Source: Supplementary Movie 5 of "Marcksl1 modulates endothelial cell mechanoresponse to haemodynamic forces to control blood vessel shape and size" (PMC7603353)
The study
The authors change the level of Marcksl1 in endothelial cells, the cells lining blood vessels, in living zebrafish embryos, and examine the cells and vessels under blood flow.

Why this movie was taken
To view the endothelial membrane together with the vessel lumen. It shows the dorsal longitudinal anastomotic vessel (DLAV) of embryos 2 days post-fertilisation: a wildtype control carrying the membrane reporter kdr-l:ras-mCherry, and an embryo with endothelial overexpression of Marcksl1-EGFP (Marcksl1b in the text), which also serves as its membrane marker. Green is endothelial plasma membrane; magenta is dextran in the lumen (rhodamine per the legend; the control's dye is uncertain, as its reporter is also red). Colours are as displayed. The two conditions seem to follow one another, wildtype first, with the clock probably restarting; this is inferred from the first and last frames and the frame count. Confocal imaging; clock in minutes:seconds, 00:00 on the first frame and 19:45 on the last. Scale bar 10 µm.

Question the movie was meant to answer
How do the endothelial membrane and the dextran-filled lumen behave over time, and does this differ between the two conditions?

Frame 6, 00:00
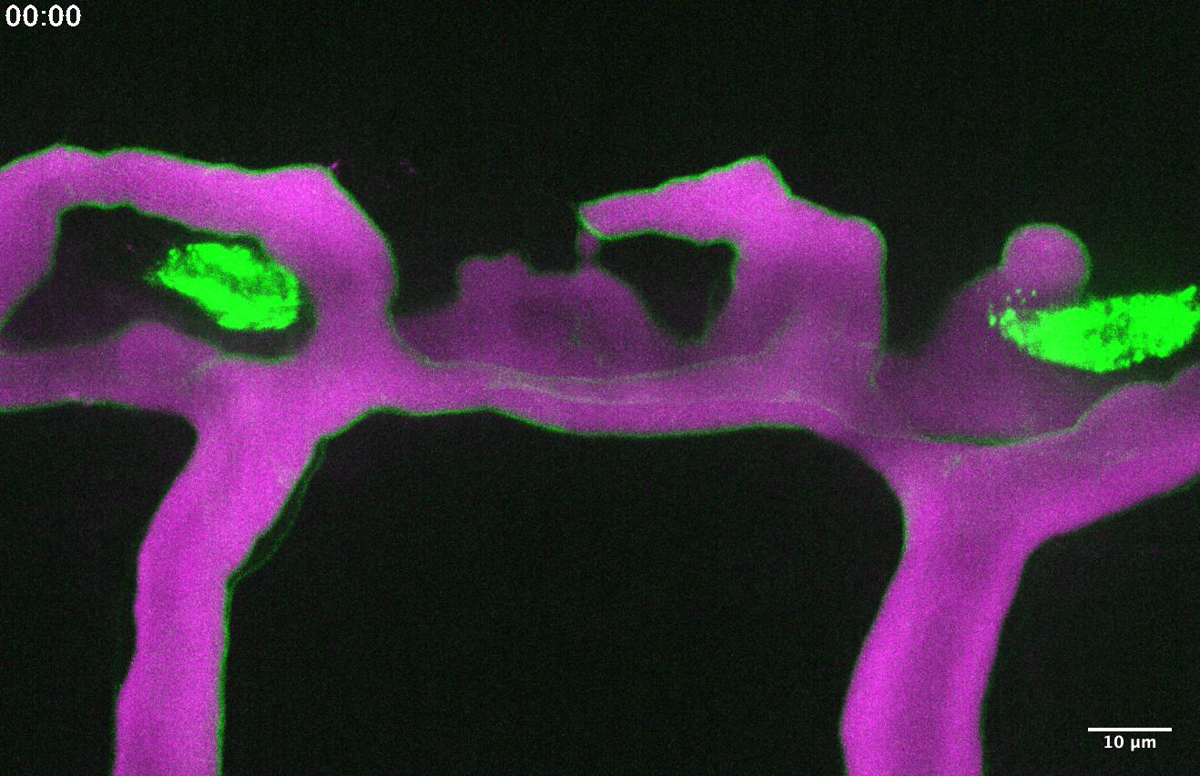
The vessel here is the dorsal longitudinal anastomotic vessel (DLAV), which runs along the top of the trunk and, in zebrafish, is fed and drained by intersegmental vessels; two join it from below. Its wall is a single layer of endothelial cells, marked here by a membrane reporter. Dextran fills the lumen and outlines the space these cells enclose. Blood pressure pushes the wall outward, while the actin cortex beneath the membrane and cell-cell junctions resist. Marcksl1 binds actin filaments at the membrane (PMC5964646), so raising its level tests whether the cortex sets how well endothelial cells hold their shape under this load.

This first embryo is the wildtype control, as the movie's opening card states. Its vessels are already open: dextran runs without interruption from the intersegmental vessels into the main DLAV tube, closely bounded by a thin, mostly smooth membrane without obvious blebs. The network is still irregular, however. One dorsal branch tapers to a tip that seems to meet a neighbouring dextran-filled region through a very narrow neck, which may be a connection opening or closing, or merely overlap in depth. A rounded, dextran-filled knob could be a blind bulge or a branch curving through the focal plane. The two intensely bright, granular masses are probably pigment cells, not endothelium. A single frame cannot show flow or wall motion.

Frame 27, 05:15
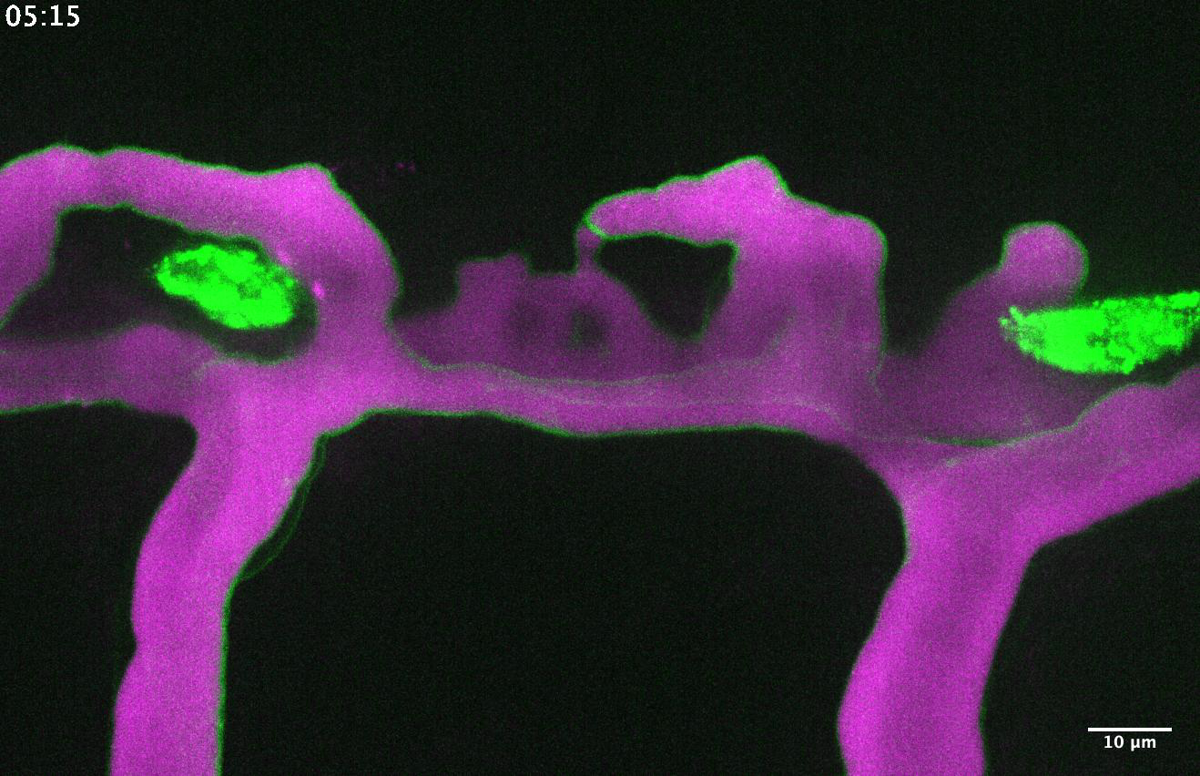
The wildtype endothelium holds its shape: over five minutes the DLAV and both intersegmental vessels keep nearly the same calibre and layout, and the wall stays smooth, with no blebs forming. This suggests that cortex and junctions balance the outward pressure on this timescale, as expected if perfused endothelium becomes less dynamic and resists deformation (PMC11841990). Dextran fills the lumen throughout and its level in the surrounding tissue does not rise, so the endothelium is not visibly leaking.

The rounded knob neither swells nor retracts, so a stable side branch or bend is likelier than a pressure-driven bleb. The tapered dorsal branch ends in a slightly blunter tip, perhaps through local membrane remodelling, though a small focus shift could do the same. Its narrow neck persists without clearly opening or closing.

In the neighbouring dim lumen, dark patches several micrometres across appear at 00:15–00:30 and again from 04:45, with weaker ones between. Blood cells that exclude dextran, entering and leaving this side pouch, would explain them. A small dextran-bright spot beside one pigment cell is seen only at the end, and could be a passing particle or dextran taken up by a cell.

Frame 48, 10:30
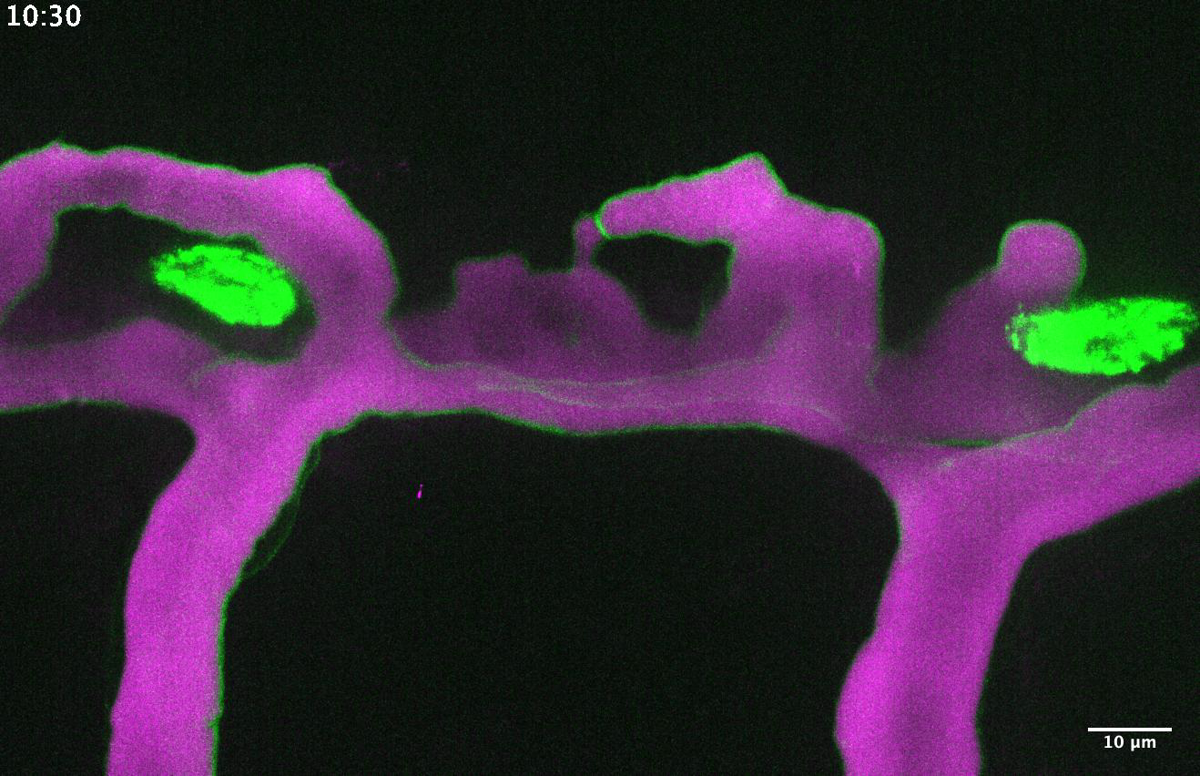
The wildtype endothelium still holds its shape under blood pressure: the DLAV and intersegmental vessels keep their calibre, no blebs form, and dextran stays inside, so cortex and junctions remain a match for the load after ten minutes.

The clearest progressive change is at the narrow neck. The tapered dorsal branch's tip draws back by roughly 1–2 µm, while the neighbouring lumen's neck now ends in a small dextran-filled bulb against it. A bright, curved membrane lies between them, so two lumens probably abut without being openly joined in this plane. Endothelial cells may be remodelling a contact there, as in anastomosis or pruning; with no fusion or separation seen, the direction is undecided, and a slow focus shift could contribute. The same branch also extends one or two very faint, filopodia-like spikes from about 08:00, clearer by 10:00. Wildtype endothelium can therefore still protrude actively without its wall giving way.

Dark patches persist in the adjoining dim lumen until about 07:00, then weaken, again suggesting blood cells lingering in this side pouch. The dextran-bright spot by the pigment cell has gone within a minute, which argues against stable uptake there. Another isolated spot, below the DLAV, appears only at the end and is not evidence of leakage.

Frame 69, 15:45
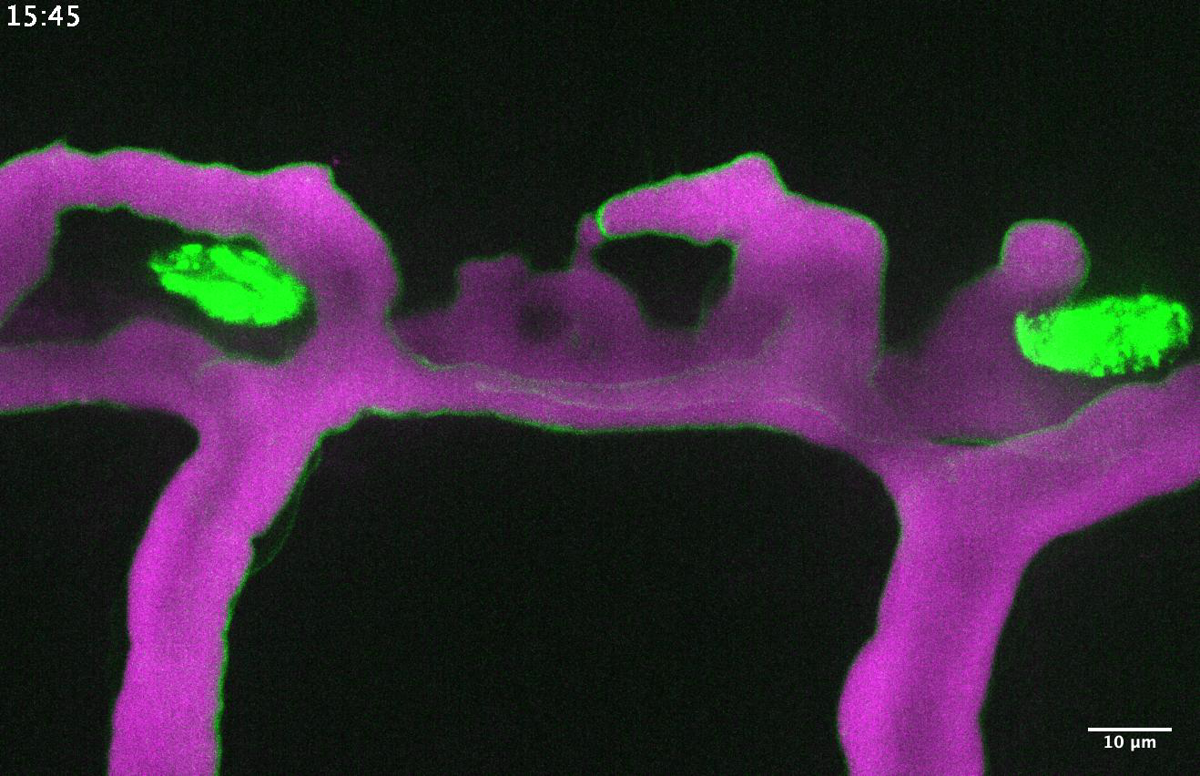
The wildtype endothelium is still at mechanical steady state: the DLAV and intersegmental vessels keep their calibre, no bleb forms and dextran stays inside, so the cortex and junctions probably continue to balance the pressure with little net remodelling.

At the narrow neck, the slow retraction seen earlier has stalled. The branch tip holds its position, and membrane still caps it opposite the small bulb, whose lumen has neither fused with it nor pulled away. This looks more like a persistent contact than rapid pruning, though a connection outside this plane remains possible.

Inside the adjoining dim lumen, a rounded dark patch about 5 µm across is distinct near 12:15, fades, then returns by 15:45. Blood cells that exclude dextran, pausing or passing there, would explain this. Shifting darker streaks in the intersegmental vessels also fit moving cells, but frames this far apart cannot measure flow. The isolated spot below the DLAV is gone by 11:15, so it shows no accumulating leak.

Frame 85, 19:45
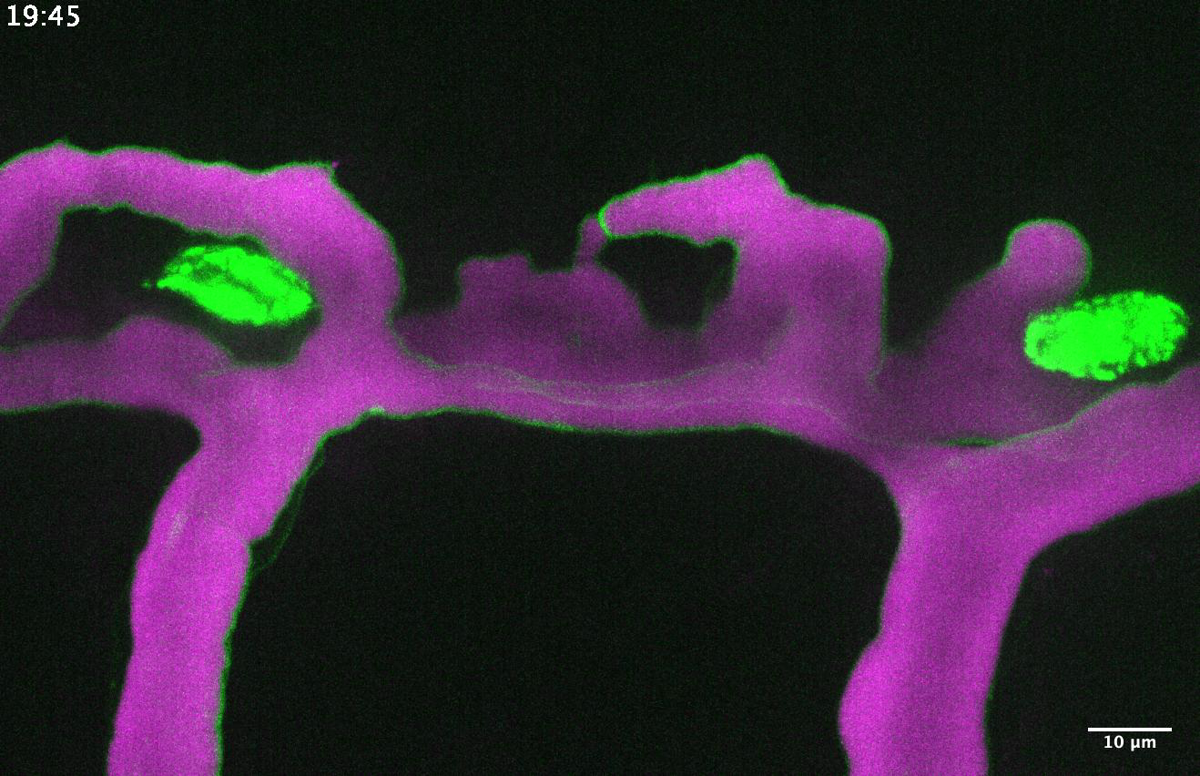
The wildtype endothelium stays at steady state to the end of this 20-minute record. The DLAV and intersegmental vessels keep their calibre, the wall neither blebs nor collapses, and the surrounding tissue remains dark, with no dextran accumulating there. The small shared displacement of vessels is more likely tissue drift than wall remodelling.

At the narrow neck, the membrane cap still separates the branch tip from the small bulb. The bulb's stalk looks slightly more even in width, but without fusion or separation the contact remains unresolved; any remodelling is slow compared with the stable main tube.

The dark patch in the adjoining dim lumen has faded again by 16:30, which favours blood cells coming and going over a fixed structure. A pale streak in one intersegmental vessel appears only at the end, so it may be a passing cell. This near-static wall is the baseline against which endothelium with raised Marcksl1 can be compared.

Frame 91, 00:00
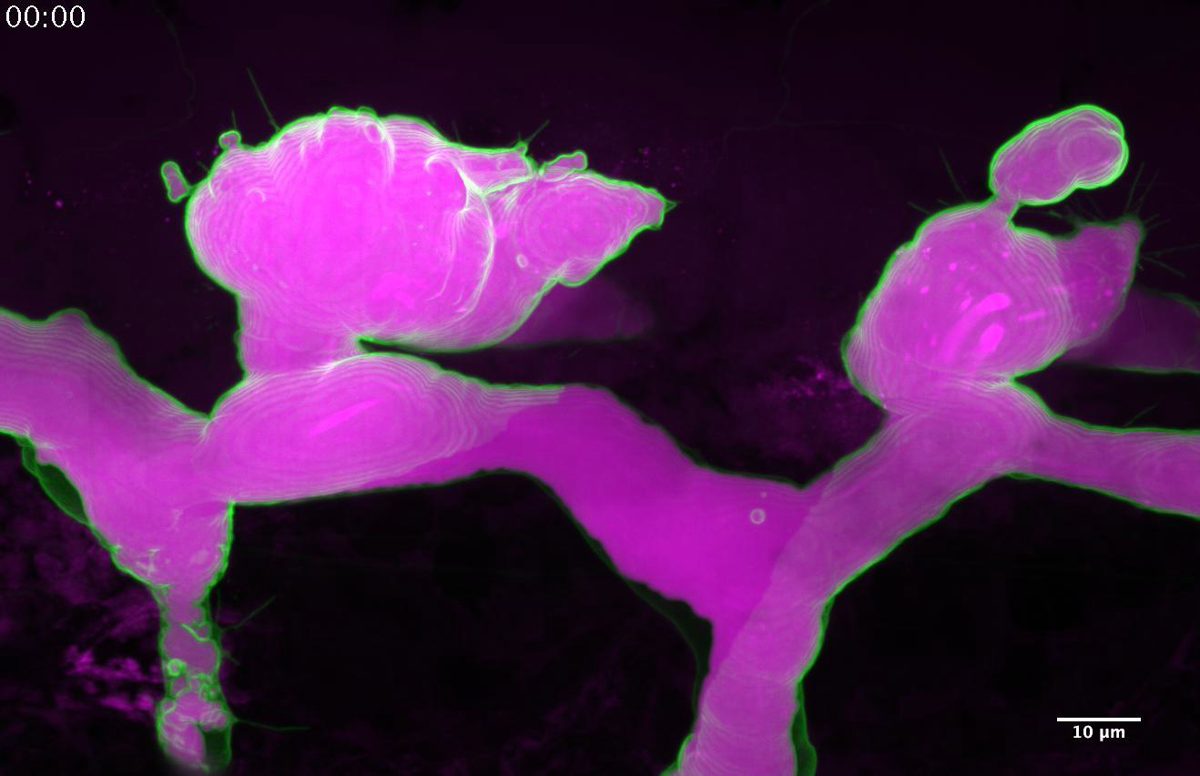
The clock restart marks a second embryo, introduced by a card as Marcksl1b overexpression and carrying Marcksl1-EGFP in its endothelium, so the contrast with the last frame is between animals, not a change in one vessel. Here the DLAV wall has yielded outward: Marcksl1-EGFP-positive endothelium forms dextran-filled sacs, the largest with a main lobe about 35 µm across (57 µm with its pointed lobe), plus small stalked blebs and thin filopodia-like protrusions. Dextran inside them suggests their lumens are, or recently were, continuous with the vessel.

Expression appears mosaic. A DLAV segment with little EGFP stays a fairly regular tube, as do some positive stretches, so Marcksl1 does not guarantee ballooning. Excess Marcksl1 probably reorganises cortical actin, favouring protrusions while weakening resistance to pressure. Poor flow or disturbed DLAV assembly could contribute.

One intersegmental vessel is narrow, with ring-like internal membranes and a patchy lumen, perhaps collapsing or incompletely open. Dextran-bright material already lies outside the endothelium beside it and near the base of the other sac, so dextran may have escaped earlier or been taken up by neighbouring cells. The fine contour lines probably come from stacked optical planes, not membrane ruffles. A single frame cannot show whether the sacs are growing.

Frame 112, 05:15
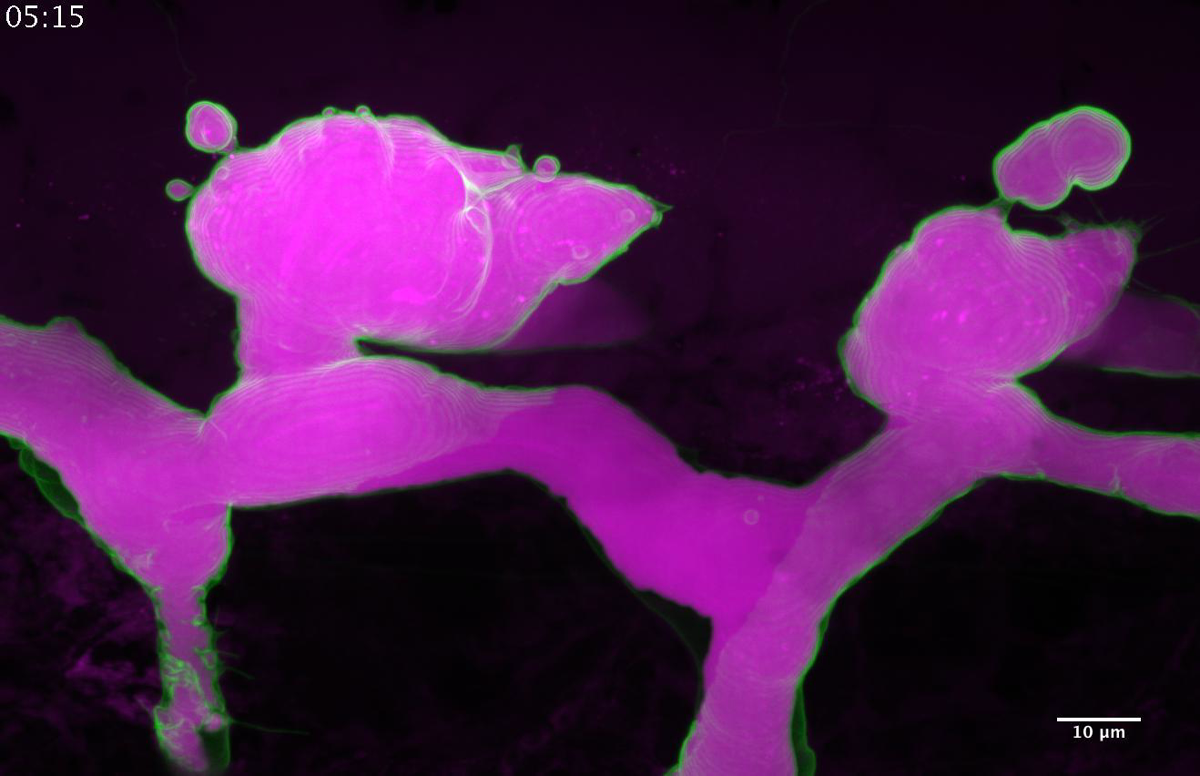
The Marcksl1-overexpressing endothelium is now seen to be actively unstable at small scale, while its large sacs keep nearly the same size. The big sacs therefore look like established deformations near a pressure balance, with local cortical failures still arising on their surfaces. One small bleb on the largest sac changes little until 03:30, then swells from about 2–3 to 6 µm by 05:15. Dextran fills it, so luminal fluid is probably pushing out a weak patch. Neighbouring blebs round up or shrink; the wildtype wall did nothing comparable.

The other sac's terminal bulb renews itself in two cycles. A lobe bursts from its tip at about 00:30–01:00 and again at 02:15–03:00, and enlarges as the lobe behind it empties, so the constriction between them moves from tip to base in under two minutes. Contraction of the older cortex probably pumps fluid into each new, weaker lobe. The cycling stops by 05:00 as the stalk loses its dextran, so it may need fluid or pressure from the sac.

Dextran also appears outside this sac at 01:00: extravascular signal at its shoulder rises by about half within 30 seconds, spreads, then declines over minutes. A brief leak that reseals is the likeliest reading.

Filopodia on the sacs' crests are lost while others remain visible, so fading EGFP alone does not explain it. The narrow intersegmental vessel rearranges its internal membranes without clearly reopening.

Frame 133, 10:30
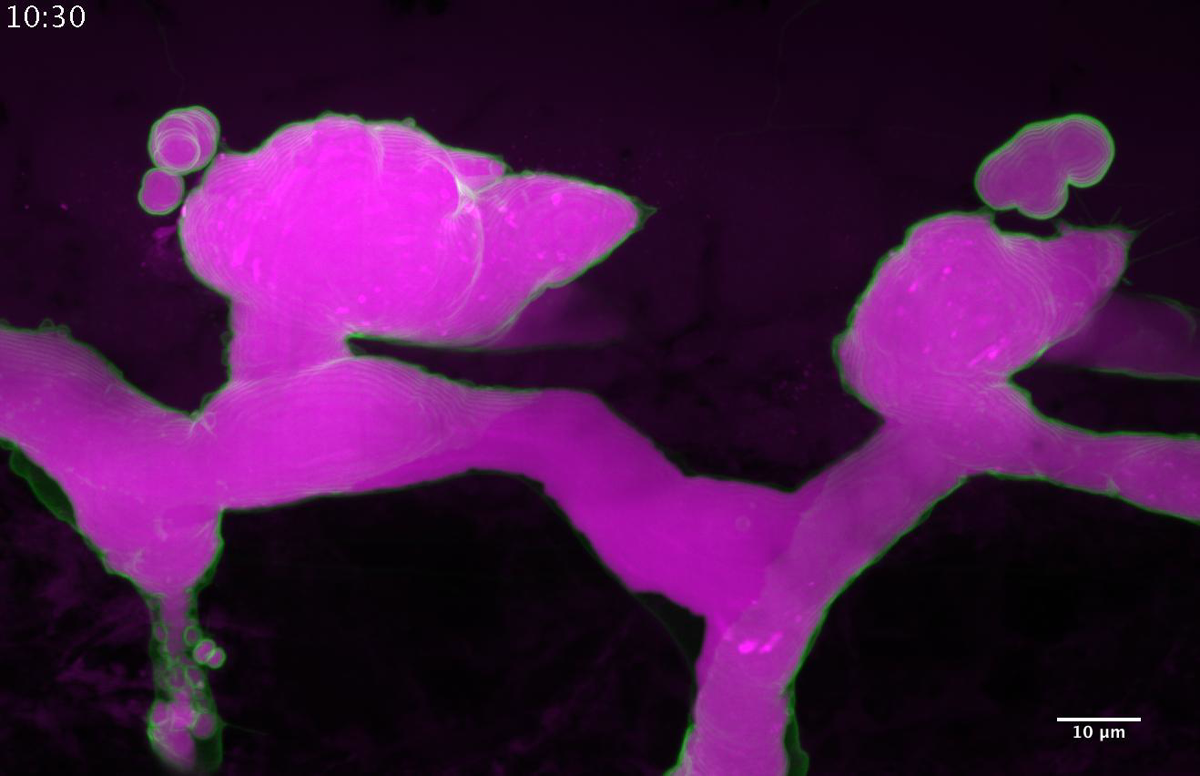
The Marcksl1-overexpressing endothelium now probably leaks as well as blebs. At 06:15 a plume of dextran appears outside the largest sac, rooted on its flank about 5 µm from the smaller of two blebs. It is renewed from the same spot, strongly at 07:00 and 10:30, and leaves a haze spreading several micrometres. No membrane encloses it, and the wildtype showed none, so a small breach or stretched junction that repeatedly opens is likelier than a bleb or a passing particle. The sac keeps nearly its size, so the loss is small.

Failure of the wall remains local. The bleb that swelled earlier buds extra lobes by 07:00, then stays about 8 µm across. Its neighbour stays about 3 µm or smaller until 08:45, then reaches about 5 µm within 45 seconds and stops. Lag, burst and plateau fit abrupt cortical weakening or detachment, followed by pressure equalisation or cortical repair. Blebs on the sac's opposite shoulder shrink, so regression also occurs.

The narrow intersegmental vessel's endothelium blebs too: a dextran-filled bleb about 4 µm wide appears by 07:00, then becomes smaller and two-lobed. The vessel's middle loses about a third of its dextran signal, suggesting further narrowing.

The other sac's terminal bulb changes only slowly but stays filled despite its dextran-free stalk, so luminal fluid is probably trapped.

